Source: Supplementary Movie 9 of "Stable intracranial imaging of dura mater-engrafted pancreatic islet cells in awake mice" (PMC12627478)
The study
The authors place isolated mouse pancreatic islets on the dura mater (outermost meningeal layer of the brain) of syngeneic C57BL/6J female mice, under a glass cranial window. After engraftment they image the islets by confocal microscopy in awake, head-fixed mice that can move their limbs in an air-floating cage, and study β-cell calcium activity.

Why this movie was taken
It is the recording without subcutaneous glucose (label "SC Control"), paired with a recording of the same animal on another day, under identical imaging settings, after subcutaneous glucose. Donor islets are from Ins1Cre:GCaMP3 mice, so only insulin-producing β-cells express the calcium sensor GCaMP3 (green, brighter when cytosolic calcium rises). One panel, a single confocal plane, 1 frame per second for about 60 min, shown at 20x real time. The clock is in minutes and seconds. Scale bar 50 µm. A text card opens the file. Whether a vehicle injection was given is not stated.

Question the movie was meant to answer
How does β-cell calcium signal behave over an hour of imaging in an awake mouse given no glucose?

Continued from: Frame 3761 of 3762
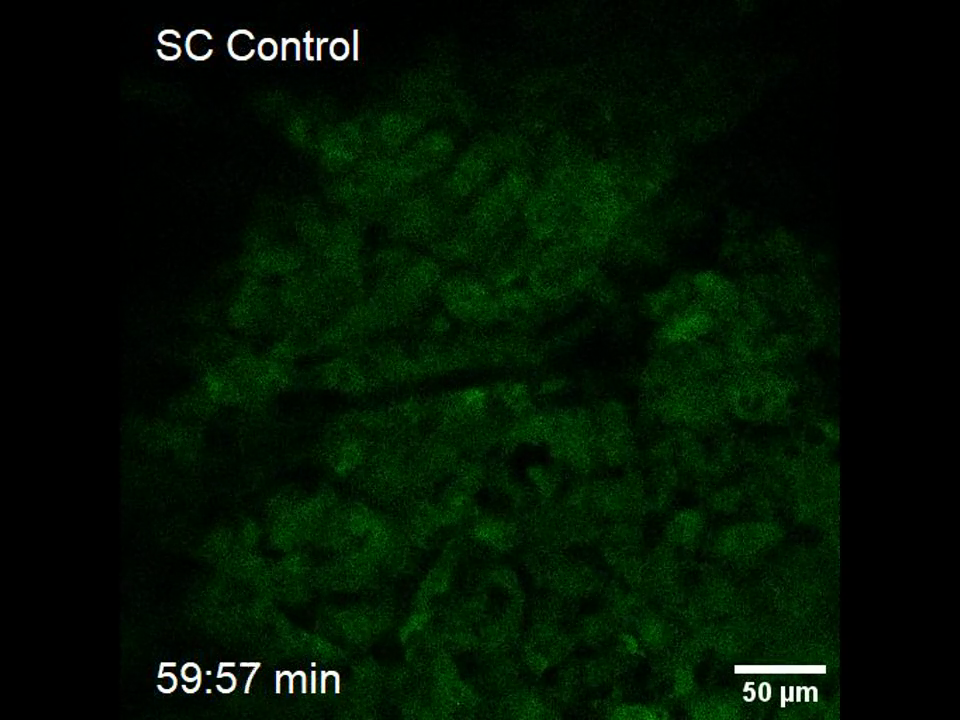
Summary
Β-cells convert glucose metabolism into electrical activity: ATP closes K-ATP channels, the membrane depolarises, calcium enters and triggers insulin release, and connexin 36 junctions tie neighbours together. GCaMP3 reports only the calcium step.

Engrafted on the dura and given no glucose, these β-cells oscillated from the first minute to the last. They fired 30 tissue-wide bursts, on average one every 118 s (range about 77 to 154 s), each lasting about 35 to 65 s at half height, followed by a last burst that stayed local. There was no long silence. Glucose-driven metabolic oscillation is the likeliest pacemaker.

Regions stayed loosely aligned. The cells farthest below the cleft rose before the upper region in nearly every cycle, usually by a few seconds and late in the hour by 10–25 s, whereas the order of switch-off varied: upper cells first at 11:53, the far flank at 19:49, the deep cells at 56:06. From about 34 min several onsets began with brief regional rises that died out, and near 59:22 only the deep cells fired fully. Peak signal fell by roughly a quarter over the hour and resting signal by about a tenth. The paired recording after glucose dims similarly and the focal plane drifts slowly here, so bleaching or drift may explain much of it.

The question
Without added glucose, the β-cells' calcium does not stay at rest: it rises and falls throughout the hour in repeated, largely tissue-wide oscillations about two minutes apart. For this islet in this plane, the movie answers the question clearly. Frames 873–1273 show repeated full cycles; high activity at 29:51 (frame 1953) contrasts with rest at 16:05 (frame 1129); frames 3313–3761 show the rhythm lasting to the end. More generally the answer is partial. This is one recording, blood glucose is unknown, the effect of arousal or handling cannot be separated, and insulin release is unmeasured. Nor can it alone show what glucose would change.

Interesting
First, the start of each burst is more consistent than its end. The region deep below the cleft usually leads, while the first region to repolarise changes. In isolated islets imaged in three dimensions, waves start at the periphery and the origin moves between oscillations in many islets [PMC11820133]; here one plane of a large graft shows a mostly stable lead. Confidence is moderate, because the true origin may lie outside the plane and many leads are shorter than the 7 s between the frames compared. Volume imaging, repeated with connexin 36-deficient donor islets or with glucokinase activation, would test this.

Second, one cell at the upper margin keeps its own rhythm. It fires about 21 times, on average every 2.75 min against the tissue's two, at all phases of the tissue's cycle (rest at 22:37 and 30:47, active at 11:25 and 33:07). That argues against regular release from inhibition by active neighbours and for very weak coupling. Confidence in the independence is fairly high, in the cause low. Single-cell dye transfer or connexin 36 staining afterwards would help.

Third, recruitment sometimes fails. A partial tissue-wide rise collapses at 04:18, and brief regional rises precede bursts near 34:10, 45:08, 50:44 and 57:02 and replace most of the final one. Intervals also shorten around 33–36 min. The events are fairly certain, their cause unknown: falling glucose, arousal, autonomic input or imaging stress. Simultaneous glucose sensing, locomotion tracking and adrenergic or cholinergic blockade, with lower laser exposure as a control, would separate these.

